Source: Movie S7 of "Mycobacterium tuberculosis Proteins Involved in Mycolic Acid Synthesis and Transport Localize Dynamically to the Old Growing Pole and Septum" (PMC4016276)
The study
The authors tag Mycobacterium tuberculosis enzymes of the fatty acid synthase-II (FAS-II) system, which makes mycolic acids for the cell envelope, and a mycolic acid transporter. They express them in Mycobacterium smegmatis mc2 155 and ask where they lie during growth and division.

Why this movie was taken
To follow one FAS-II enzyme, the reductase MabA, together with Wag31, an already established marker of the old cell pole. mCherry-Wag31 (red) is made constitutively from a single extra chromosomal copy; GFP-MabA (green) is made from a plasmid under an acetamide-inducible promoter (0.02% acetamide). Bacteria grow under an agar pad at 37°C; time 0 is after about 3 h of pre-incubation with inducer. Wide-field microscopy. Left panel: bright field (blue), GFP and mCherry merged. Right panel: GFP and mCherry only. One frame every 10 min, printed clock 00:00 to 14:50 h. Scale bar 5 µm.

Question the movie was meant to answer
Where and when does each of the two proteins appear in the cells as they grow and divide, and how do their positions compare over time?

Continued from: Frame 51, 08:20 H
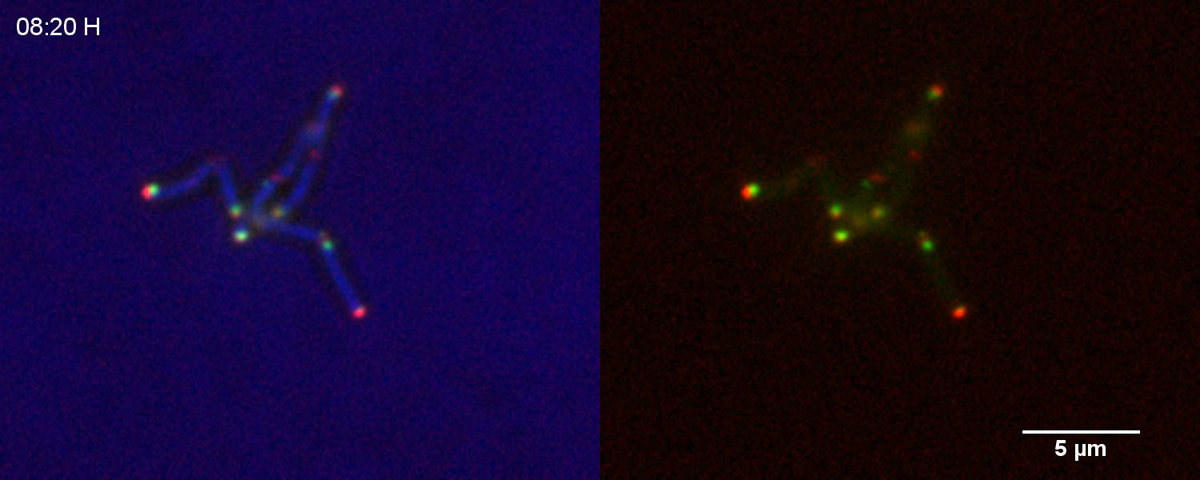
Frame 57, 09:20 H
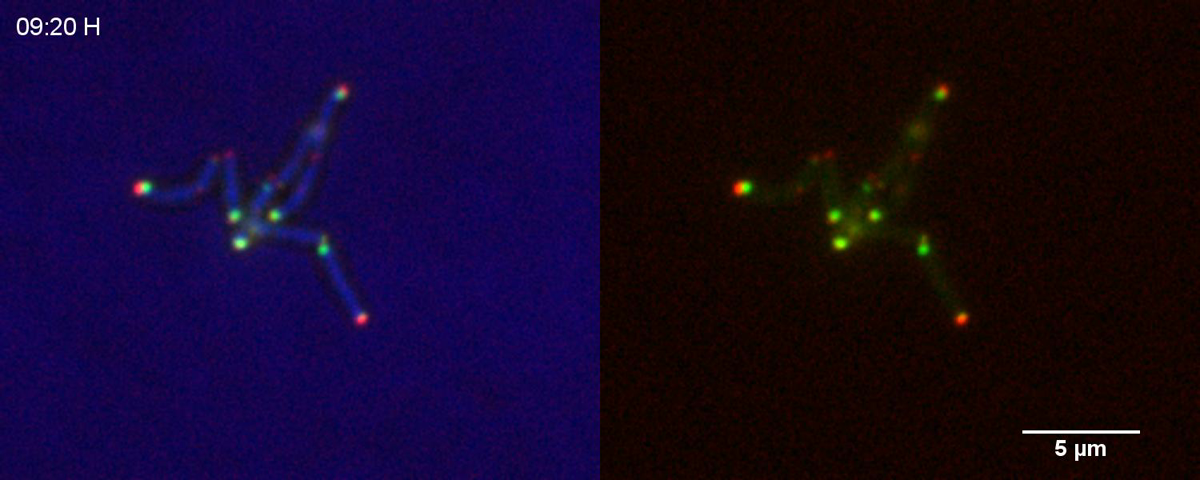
The first cell's old-pole half appears to be dividing again. Its internal Wag31 site, elongated earlier, resolves from about 09:10 into two foci roughly 0.6 µm apart at the sharpening bend, the spacing the first septum's foci showed as its young poles formed. In bright field the two arms now end side by side with a dark gap between their tips, which suggests that the daughters have parted there. A third, weaker Wag31 focus lies about 1.5 µm toward the old pole and may mark a later site. These foci carry little MabA, so Wag31 again leads.

The young poles from the earlier divisions become more MabA-rich. The first cell's pair drifts to about 1.2 µm apart, and the sister's compact focus brightens while its partner remains diffuse. The sister's mobile MabA focus strengthens too, with its weaker partner still on the far side of the internal Wag31 at a now sharper bend, favouring a division-associated assembly over an aggregate. In the first cell's new-pole half, a second faint MabA spot appears about 0.6 µm from the first.

The first cell's old pole advances about 0.4 µm with MabA still behind Wag31, as expected if both follow the growing tip. MabA at the sister's old pole has risen gradually and is now about seven times brighter than the body.

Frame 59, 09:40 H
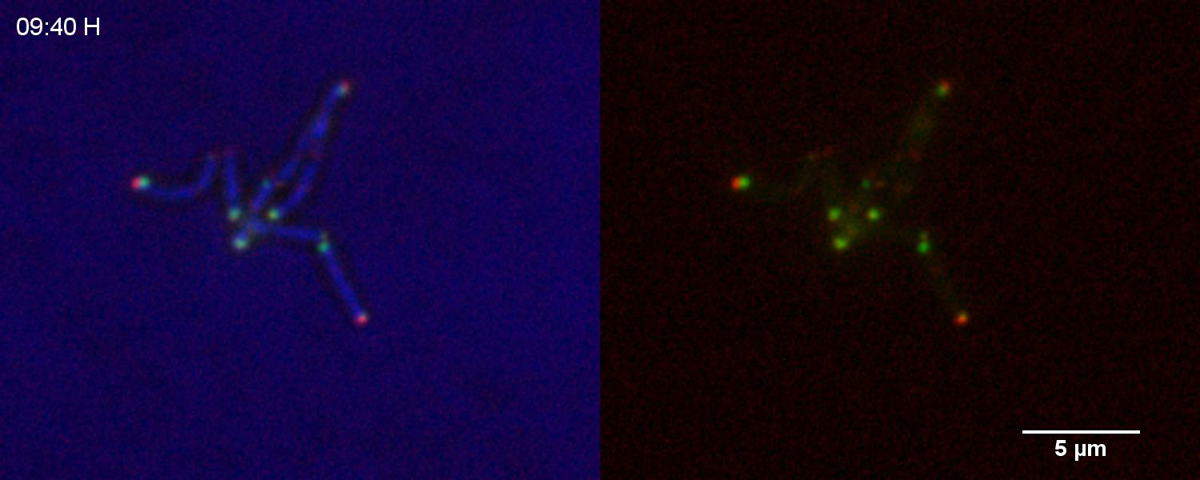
The first cell's old-pole half seems to be carrying its second division forward, with MabA beginning to join Wag31. The two foci at the bend lie about 0.6 µm apart at first and nearer 0.8 µm by the end. The one on the old-pole side becomes relatively richer in MabA, while its partner stays mainly Wag31. If this holds, it repeats the order at the first septum, Wag31 first and MabA later, although both foci are faint.

The sister's old-pole half gains a hint of Wag31 between its mobile MabA focus and the old pole. It could be a future division site, but it barely exceeds background. The mobile focus stays about 0.45 µm from its neighbouring Wag31 site.

All foci dim at the end, so neither protein need be lost. The MabA zone stays behind Wag31 at both layered poles. The sister's new pole advances about 0.2 µm, whereas its old pole, still mainly Wag31 with weaker MabA beneath it, does not measurably move.

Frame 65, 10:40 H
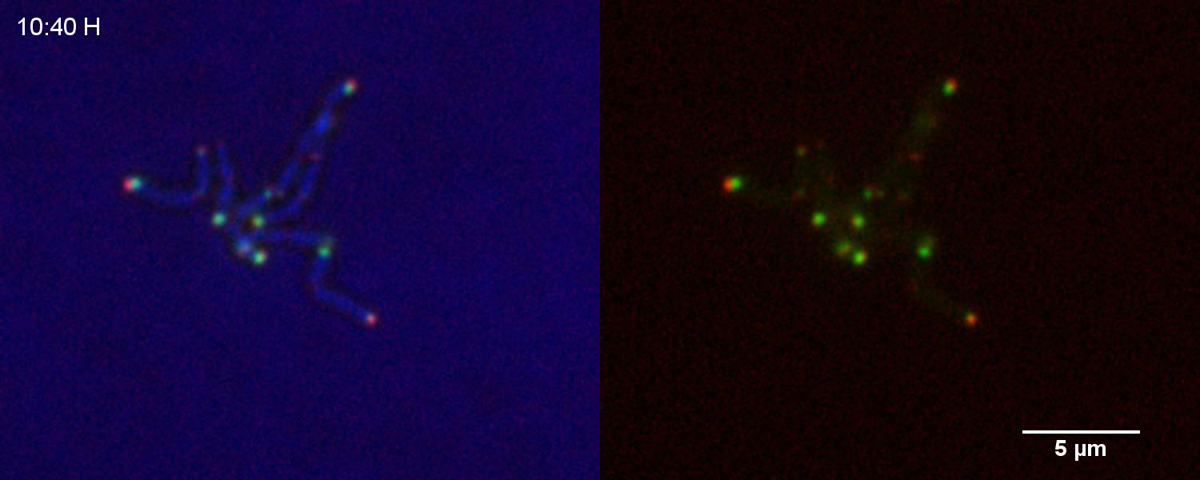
The first cell's daughters now come apart, and a later generation follows. Between 09:50 and 10:00 the young pole of the new-pole half swings by about 0.6 µm, and the spacing of the first cell's MabA-rich young poles jumps from 1.3 to nearly 2 µm, reaching 2.4 µm by 10:40. After hours of slow drift, so abrupt a step suggests final separation; in other work M. smegmatis daughters snap apart mechanically within milliseconds (PMC4999543). The sister's young poles stay about 1.2 µm apart.

In the sister's old-pole half, the straight rod kinks between 10:00 and 10:10, close to the faint Wag31 seen earlier, supporting a division site there. Buckling during blocked elongation or partial rupture of a septum could explain it; no gap is resolved at the kink. Length along this part gains about 0.4 µm at the kink and about 1 µm over the hour. Its old pole keeps weaker MabA beside strong Wag31. A gap begins to show at the corner where the two MabA spots flank Wag31.

In the first cell's old-pole half, the arms fold almost parallel with a dark gap between their ends. The paired foci lie 0.8–0.9 µm apart, and MabA strengthens at the old-pole-side focus. In its new-pole half, the two MabA spots persist about 0.5 µm apart.

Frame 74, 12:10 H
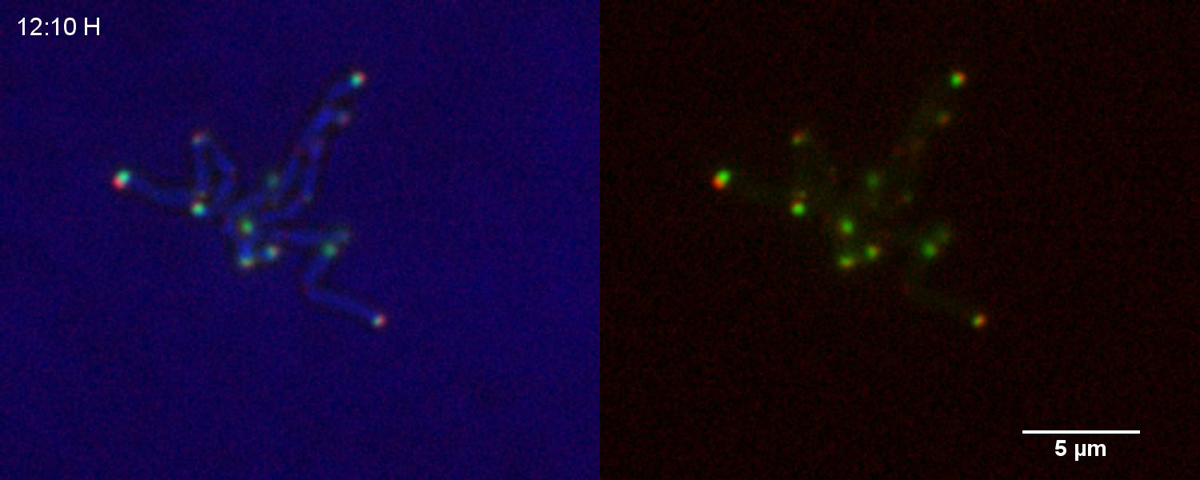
Young ends keep moving apart as later divisions proceed. The first cell's MabA-rich young poles separate from about 2.4 to 3.6 µm. The sister's stay closer, widening from about 1.2 to 1.5 µm as the diffuse one becomes compact. In the sister's old-pole half, the two MabA spots flanking Wag31 move from about 0.5 to 0.8 µm apart and two rod ends part between them, confirming paired young poles rather than an aggregate. The first cell's new-pole half divides as well: its two MabA spots separate from 0.5 to 0.9 µm, and the rod breaks into two ends that lie side by side. In the sister's new-pole half, MabA becomes visible by about 11:30 at an internal site where Wag31 was already present at 09:20.

At the sister's old pole MabA rises while Wag31 fades, so the two become comparable. Every established pole therefore holds both proteins, with MabA building up over hours, probably as expression rises. The first cell's new pole also becomes distinct and carries both. At its old pole MabA now lies obliquely beside Wag31, while other poles keep their inward offset, so channel shift alone cannot explain it.

In the first cell's old-pole half, the arms open into a V and their tips converge to 0.5 µm or less, so parted tips can touch again.

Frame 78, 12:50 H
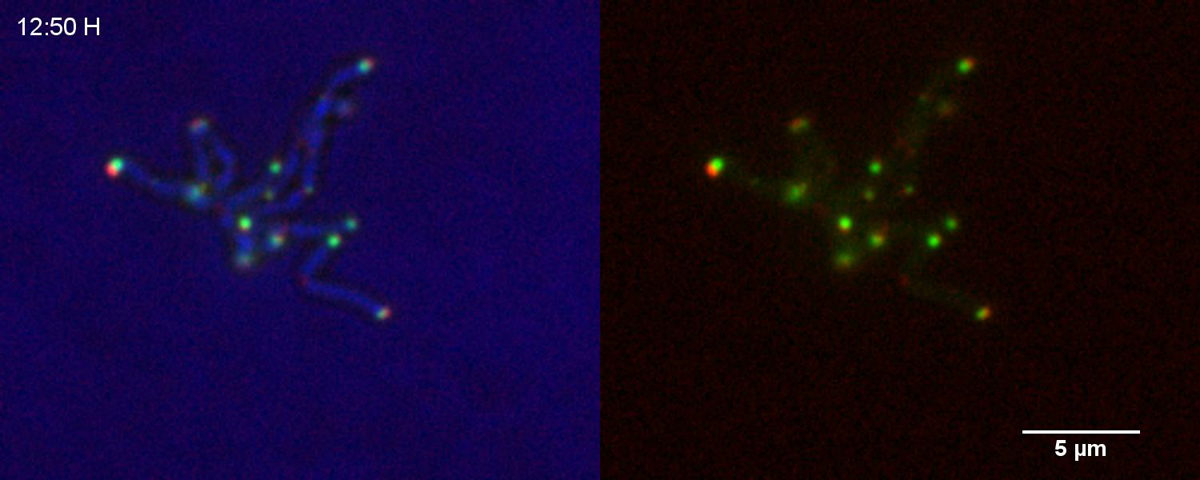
The microcolony keeps elongating while division ends separate: distances between outer tips rise by about 0.2–0.5 µm. The first cell's young poles part from about 3.6 to 3.9 µm before one blurs; the sister's remain about 1.5 µm apart. In the sister's old-pole half, the two MabA-rich spots resolve at two rod ends about 1.1 µm apart. In the first cell's new-pole half, the second-division ends move from 0.9 to 1.2 µm apart: one is a strong MabA focus, the other a weak focus with both proteins.

The abrupt sharpening of some foci and simultaneous blurring of others by 12:50 reflects cells at different heights, not MabA moving between sites.

Faint internal Wag31 persists in the arm between the V's tip and the first cell's young pole, and at the sister's kink, with little MabA at either. These may be later division sites, with Wag31 leading. At the internal site of the sister's new-pole half, by contrast, MabA now matches Wag31, which came first. Where the first cell's young pole lies over the third Wag31 site, the two foci are only about 0.6 µm apart and blur together. Established outer poles retain adjacent, incompletely overlapping MabA and Wag31, which fits continuing polar envelope synthesis.

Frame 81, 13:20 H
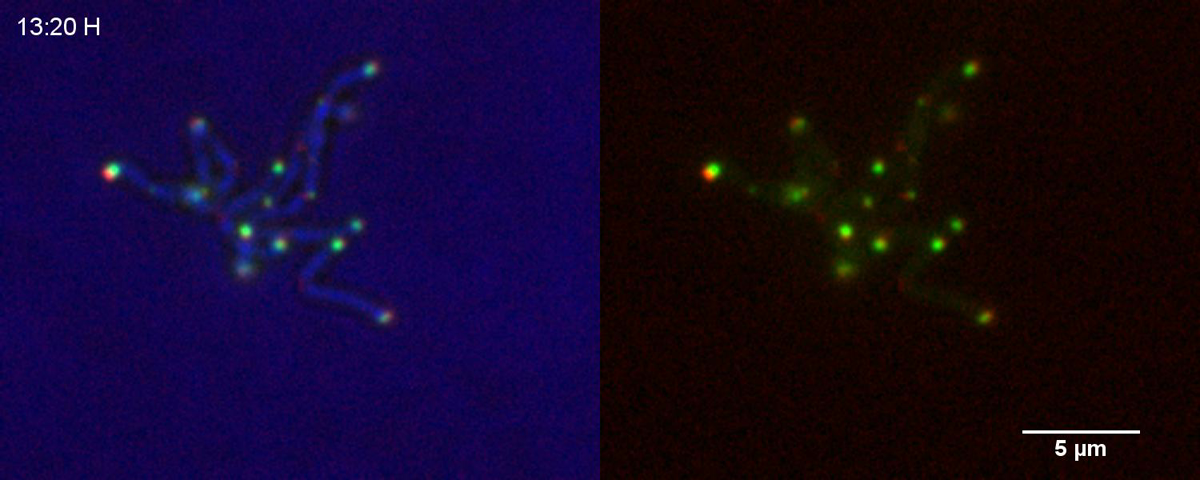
The ends made by the second division in the first cell's new-pole half keep moving apart: the strong MabA focus and the weak mixed one separate from about 1.2 to 1.5 µm, about 0.1 µm every 10 min. In bright field each sits at a rod end, and the two rods slide past one another, so both are young tips rather than a focus effect. Growth of the daughters and their neighbours probably drives this. The sister's old-pole-half pair widens only from about 1.1 to 1.2 µm, and the sister's first pair from about 1.5 to 1.6 µm. Outer poles separate by 0–0.4 µm.

In the first cell's old-pole half, a faint MabA focus becomes clearer about 2 µm behind the large Wag31 deposit. It lies about midway between the old pole and the third Wag31 site, so it is a new site and suits the next division. No clear Wag31 is visible with it, so this faint site does not show Wag31 arriving first. The folded region nearby remains crowded, and its two close foci, about 0.5 µm apart, cannot be assigned to particular tips. The kink's Wag31 persists without clear MabA, whereas outer poles keep both proteins side by side.

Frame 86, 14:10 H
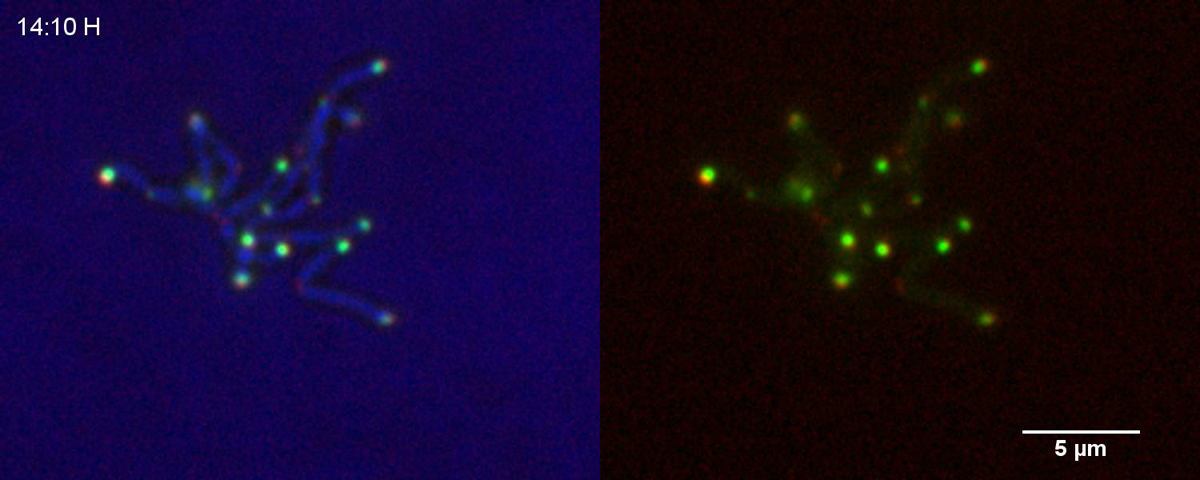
The microcolony keeps spreading, probably because elongating rods push against one another. In the first cell's new-pole half, the second-division tips separate from about 1.5 to 2.0 µm. The strong MabA tip barely moves, whereas its weak partner shifts by about 0.3 µm together with the sister's young pole and a neighbouring two-protein focus. So part of this spreading is shared displacement of a group of rods as well as growth at the two tips.

That neighbouring focus, in the sister's new-pole half, sharpens into a compact tip-like site with partly offset MabA and Wag31, although focus probably contributes. In the crowded fold of the first cell's old-pole half, one of the two close foci stands out with more MabA, but which tip it marks is unclear. The faint focus midway along that half's outer part persists, with at most a trace of Wag31.

The sister's old-pole-half young poles widen from about 1.2 to 1.3 µm. The arms flanking its kink lengthen by only 0.1–0.2 µm each, and Wag31 there still lacks clear MabA. Established poles retain both proteins with incomplete overlap.

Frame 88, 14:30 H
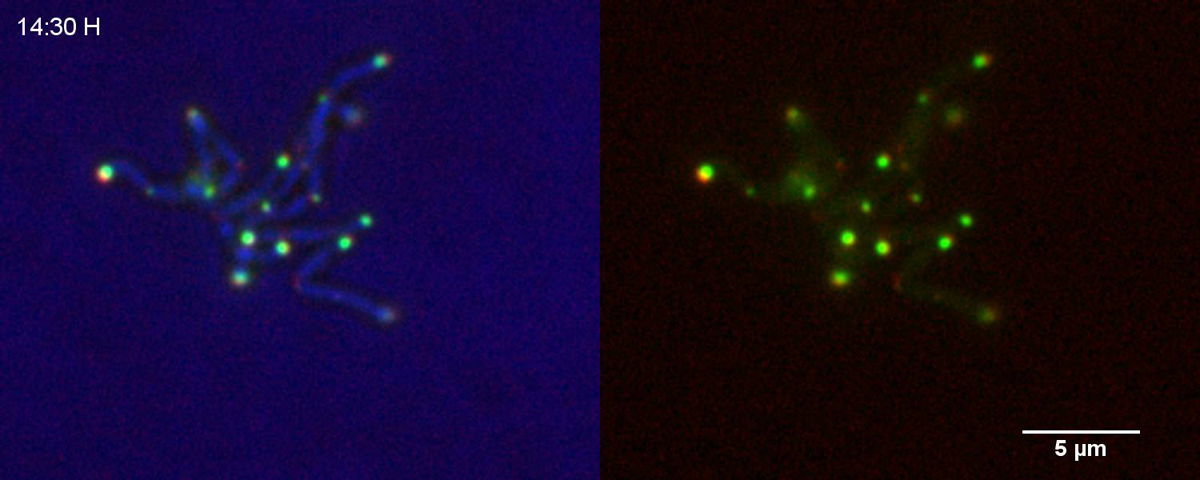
The microcolony is still growing, but modestly, and is still adding internal sites. In the sister's old-pole half, a faint focus appears by 14:20 about midway between the kink and the old pole, and persists at 14:30. It is near background and carries about as much MabA as Wag31, so its order of arrival cannot be read, but its central position suits the next division site. The arms on either side of the kink each lengthen by only about 0.1–0.15 µm, and the kink's own Wag31 remains without clear MabA.

A second weak focus, containing both proteins, becomes clearer beside an existing Wag31 spot among the crossing rods. Focus or overlap could explain it. In the sister's new-pole half, bright field now shows a rod end at the two-protein site, where Wag31 had come first, so this half appears to have divided too.

The second-division tips of the first cell's new-pole half hold at about 2.0 µm, and the sister's old-pole-half pair at about 1.3 µm. Pushing between rods may therefore be uneven. Strong MabA at these young ends and its incomplete overlap with Wag31 at the outer poles remain unchanged, consistent with stable assembly zones.

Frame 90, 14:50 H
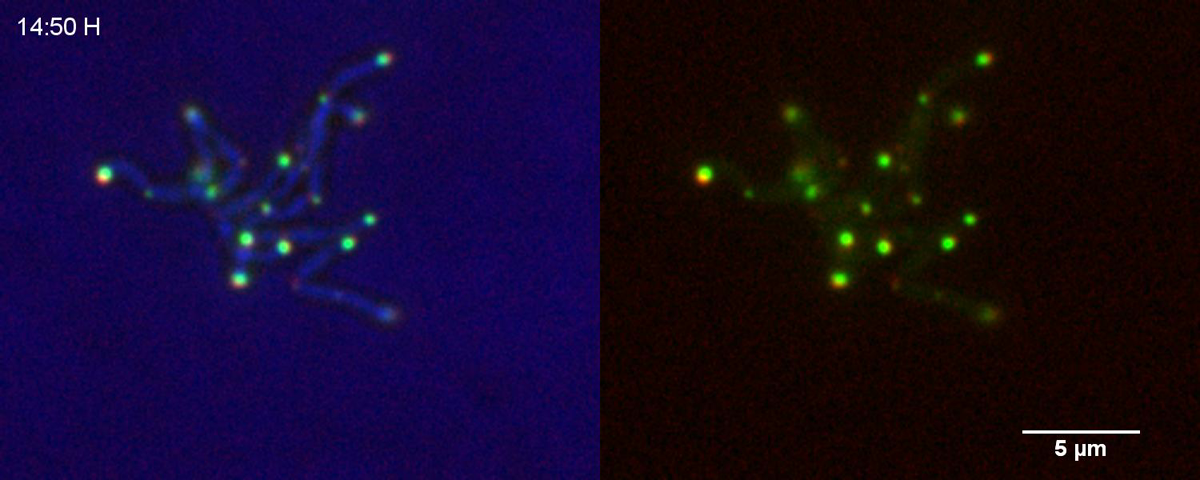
The microcolony changes little in these last 20 min, keeping its envelope assembly zones in place while it spreads slowly. The second-division tips of the first cell's new-pole half move from about 2.0 to 2.2 µm apart, and the sister's old-pole-half pair by less than 0.1 µm. The dim two-protein site at the first cell's new pole sharpens at 14:50 into a compact focus at a visible rod end, with Wag31 beside MabA. It is therefore a true pole rising into focus, not new recruitment. The faint site between the sister's kink and old pole persists with MabA; its Wag31 is no longer clear.

Over the film, Wag31 marks poles and most internal sites first. MabA joins the two best-followed septa later and dominates the young poles they form, and at old poles it builds up gradually. Rising induction explains much of this: the sister's septum held Wag31 alone while that cell made almost no MabA. Late sites found with Wag31 alone or well before MabA, such as the kink and the one in the sister's new-pole half, support a real order at septa. MabA probably helps supply mycolic acids there, although localisation alone does not show enzyme activity.

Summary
Mycobacteria elongate at their poles and convert each septum into two new poles. Wag31 organises peptidoglycan synthesis at these sites, while MabA helps make mycolic acids for the outer envelope. At 00:00 two rods, probably sisters, carry Wag31 at their poles, very unequally, and MabA is undetectable. Both lengthen and gather internal Wag31 by 00:30. MabA appears faintly at the first cell's septum from 00:50 and strongly by 02:40. That site splits into two MabA-rich foci from about 03:20, which drift apart, jump from 1.3 to 2 µm around 10:00 and reach nearly 4 µm by 12:40. The sister follows about two hours later. Internal Wag31 appears in the new halves from about 04:00, before the earlier daughters have visibly parted. MabA is faint at the first cell's old pole by 02:40, detectable at both old poles by 04:30, and rises for hours, more slowly at the sister's. From about 09:20 second divisions follow: three of the four halves show new rod ends, and the fourth folds with its arm tips apart. By 14:50 the two rods have become a branched-looking microcolony of bent, crowded rods, with MabA dominating young poles and both proteins at outer poles.

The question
The movie answers this partly, and best for location. Both proteins concentrate at poles and division sites, overlapping incompletely, with faint MabA also along the cell body. In the paper's control, free GFP instead fills the rods. Wag31 comes first: it marks poles at 00:00 and internal sites at 00:30, whereas MabA joins the first septum from 00:50 and the sister's clearly by about 04:00. MabA then dominates young poles (08:00, 14:50). At old poles it builds up gradually, lying just behind Wag31 at 08:00. Rising, uneven induction confounds these delays, most of all in the sister, which made almost no MabA before about 02:10. Internal sites late in the film that hold Wag31 alone, or hold it well before MabA, support a genuine order at septa, but they are faint, and one faint late site shows MabA without clear Wag31. Septal wall and the crowded fold of the first cell's old-pole half are not resolved.

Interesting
1. MabA lies about 0.2–0.3 µm behind Wag31 at some poles (08:00). Mycolic acid synthesis may occupy a zone behind the tip scaffold; in other work, envelope precursor enzymes gather in a subpolar membrane domain (PMC9878328). Fairly sure: the offset points inward at differently oriented poles, which a uniform channel shift cannot produce, though it is only about 0.1 µm at the sister's old pole and turns oblique at the first cell's. Test with beads for registration, swapped fluorophores and a trehalose-based mycomembrane label.

2. The sister forms a MabA focus without visible Wag31 (02:40–04:30), which moves beside internal Wag31 by 07:10. A second MabA spot appears on the other side of that Wag31 by 08:20, and the two end at separate rod tips by 12:50. Some MabA assemblies may form independently and be captured at division sites. Moderate confidence in capture, low in the mechanism. Test with native-level tagging, photobleaching recovery and Wag31 depletion.

3. Rods bend at internal Wag31 sites, the first cell's young poles jump apart between 09:50 and 10:00, and the sister's old-pole half kinks between 10:00 and 10:10. This fits septa as mechanical weak points: M. smegmatis daughters are known to snap apart within milliseconds (PMC4999543). The movements are clear, but frames 10 min apart cannot show their mechanism. Test with wall and membrane dyes, faster imaging, and microchannels that limit crowding.

